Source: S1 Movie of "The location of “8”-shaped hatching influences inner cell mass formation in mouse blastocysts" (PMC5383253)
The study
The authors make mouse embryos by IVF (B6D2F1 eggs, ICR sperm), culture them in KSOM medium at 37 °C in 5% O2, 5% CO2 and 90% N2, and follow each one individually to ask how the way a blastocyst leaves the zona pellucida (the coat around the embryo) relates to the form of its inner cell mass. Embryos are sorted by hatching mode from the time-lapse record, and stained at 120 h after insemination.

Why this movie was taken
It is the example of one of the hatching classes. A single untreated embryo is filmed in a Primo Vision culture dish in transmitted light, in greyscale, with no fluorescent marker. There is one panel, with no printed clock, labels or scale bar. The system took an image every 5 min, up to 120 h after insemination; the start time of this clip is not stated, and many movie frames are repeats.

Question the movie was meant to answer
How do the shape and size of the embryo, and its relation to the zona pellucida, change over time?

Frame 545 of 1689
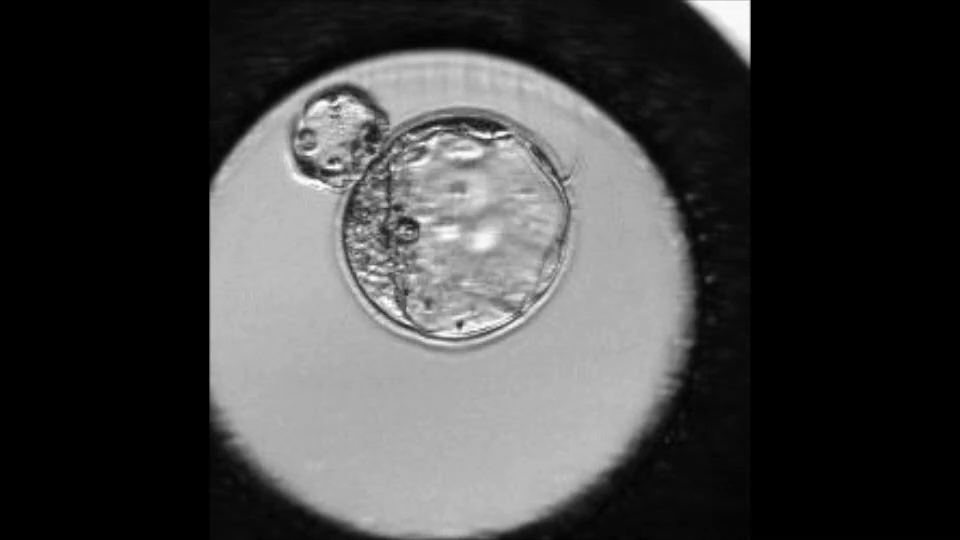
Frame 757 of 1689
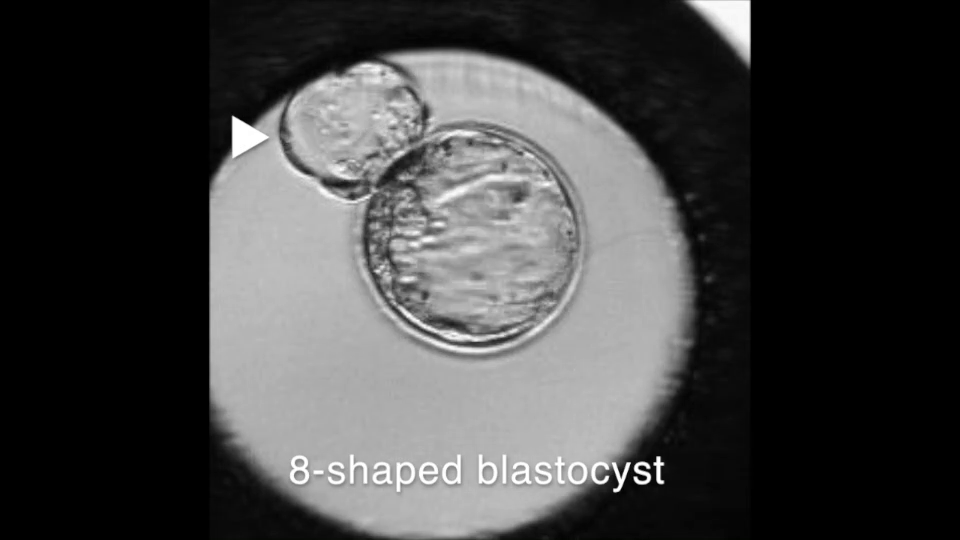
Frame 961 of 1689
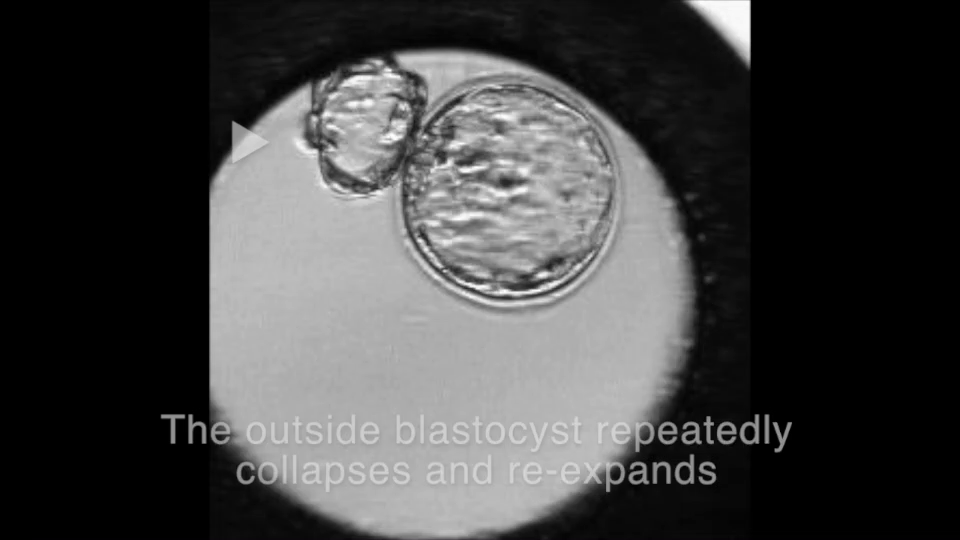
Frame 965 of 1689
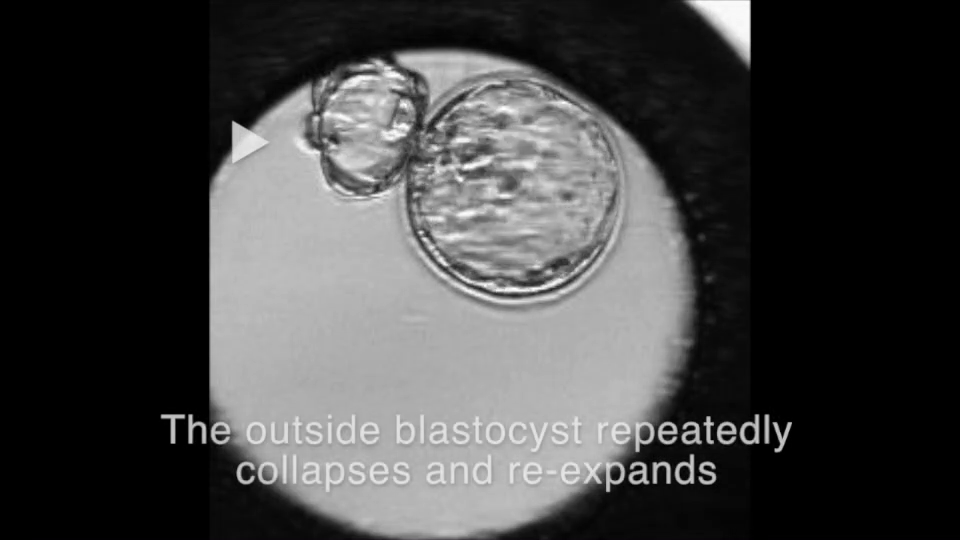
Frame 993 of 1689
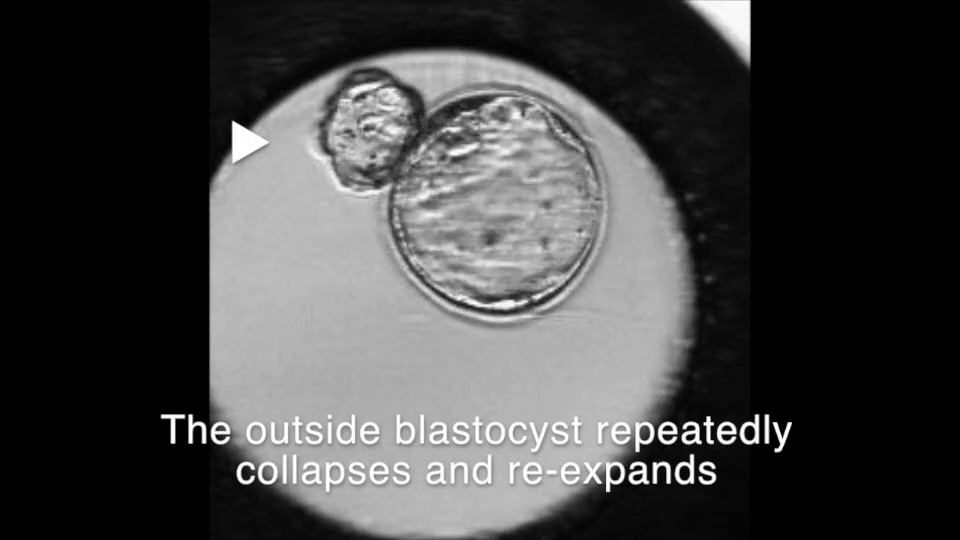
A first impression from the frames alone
One blastocyst behaves as two fluid compartments whose coupling changes over time. The frames show the sac losing a third to half of its outline near 443, 492, 1050, 1108 and 1532 while the encapsulated part stays taut. Near 1290 and 1353 both parts shrink together, by about 3% and 6% in inner width. Near 810 the inner part retracts while the sac is still nearly full. One freely connected blastocoel should not keep a taut part and an emptied part at once. A variable seal made by cells in the breach is an inference. If real, it would let a hernia leak without draining the embryo, and could explain why hatching stalls.

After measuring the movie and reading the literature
Hatching embryo's inner part often shrinks with its hernia
In one half-hatched mouse embryo, the part still in its coat shrank slightly at each of five late, well-focused collapses of the bulge outside, so the claim that it stays full is wrong there, though whether fluid passes through the hole was not tested.

A mouse blastocyst leaving its coat through a small hole becomes a figure of eight: a free sac outside, a larger part still held by the zona. The first reader saw the sac empty while the inside stayed taut, and argued that one open cavity could not do this, so cells in the breach must form a variable seal. The test that would decide this, dye or a membrane marker at the neck, cannot be run here, and this is one embryo.

The sac collapses are real, with rough area losses of about 20-65%. I measured the inner radius on many diameters, pairing angles before and after. At 5 of 5 late, well-focused collapses (1291, 1354, 1474, 1534, 1579) it falls by 1.4-4.2 px on about 112 px. All five pass the 5th percentile of quiet windows, but only two exceed their extreme. The event near 1532, offered as taut, is among the five. The inside then recovers slowly after 1354 and 1474. At 967 a separate ring profile shows a 2 px fall and recovery, though calipers could not score it.

Other events do not help. At 1054 and 1108 the embryo was defocused beforehand and the measures disagree; 1186 is weak. Before 950, 0 of 4 scoreable collapses show an inner fall: 445, 586, 715 and 838. At 443 and 586 the lost fluid would move the radius by only 0.2-0.5 px. The collapse at 838 is large and counts against my reading, though the inside is tilted and defocused. Near 790-845 the inside retracts before the sac does.

I favour one elastic, pressurised cavity with a narrow neck (55%): the sac empties quickly, the inside drains a little, and the zona recoils so the inside still looks full. That is inference. Contraction of the whole epithelium would look the same, and a seal that opens late is not excluded.

The paper reports outside collapse in 64/74 such embryos and inside collapse in 0/74, suggests inside-to-outside flow, and draws an open neck in Fig 1B. Figs 2 and 8 show sac collapse without measuring the inside; Figs 4, 5 and 9 do not resolve the neck. Its 50% threshold would miss losses this small. S2, viewed but not measured, offers no matching event. What remains new is small: a measured inner loss at five collapses of one embryo.

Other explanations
(1) Variable cellular seal at the neck (about 18%). For: 0 of 4 scoreable collapses before 950 show an inner fall, against 5 of 5 late in-focus ones; 838 is not explained by a small sac. Against: at 443 the collapsing lobe's whole content would move the inner radius only about 0.2 px, and at 586 about 0.5 px against null sd 1.33 (rough estimates); 838 is tilted and defocused; no image resolves the neck.
(2) Contraction of the whole trophectoderm, shrinking both parts at once whether or not they connect (about 15%). For: crenated outline and gap at 1354-1360. It predicts the same coincidence; untested.
(3) Two permanently separate cavities (about 6%). Against: repeated coincident falls. Compatible only with a shared trigger, as in (2).
(4) Rotation, defocus or edge choice producing the falls (about 6%). For: the ring fit jumps 3-4 px without a collapse (e.g. 1279), and the embryo often moves at collapse. Against: calipers remove the 1279 jump (+0.7, +0.2, -0.2, -0.3) but keep the late falls. It may well account for 1054 and 1108.

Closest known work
Nearest, PMC5383253 (source, opened and read in full): same embryo and same sac collapses, no inside collapse in 0/74, and a suggested inside-to-outside flow. Left as new: only the paired measurement that the inside falls 1.4-4.2 px at 5 of 5 late in-focus collapses in this one embryo.
PMC4682972 (opened, passages): 8-shaped mouse hatching with two blastocoels and low hatching rate; photographed two or three times a day, no collapse or coupling in the passages read.
PMC6334947 (opened, passages): time-lapse contraction of human blastocysts from the zona; not a two-part embryo in the passages read.
PMC5760060 (opened, passages): human 8-shaped blastocysts, clinical outcome; no fluid dynamics in the passages read.
PMC10546075 (listing only): review of spontaneous collapse in human blastocysts.
Seven searches showed no title or opening on fluid coupling across the breach; this is a limited search.

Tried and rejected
Inscribed-circle and RANSAC segmentation of inner size: spoiled by clipping, overlap and captions; kept for rough sac area. Parallel run failed for memory. Ring fit and straightened ring profile switch edges after about 1160; used only for slow trends and 967. Four-angle calipers (36) and paired many-angle calipers with a null (38) adopted for late events. The event list in a check was chosen by hand after seeing the traces and omitted 838 and 1226; both were checked afterwards: 838 is against my reading, 1226 for it. My earlier statement that all eight collapses from 1054 to 1579 fall was withdrawn: 1054, 1108 and 1186 are not reliable. 1607 and 1657 could not be scored. Timing in minutes not attempted (no clock, repeated frames).

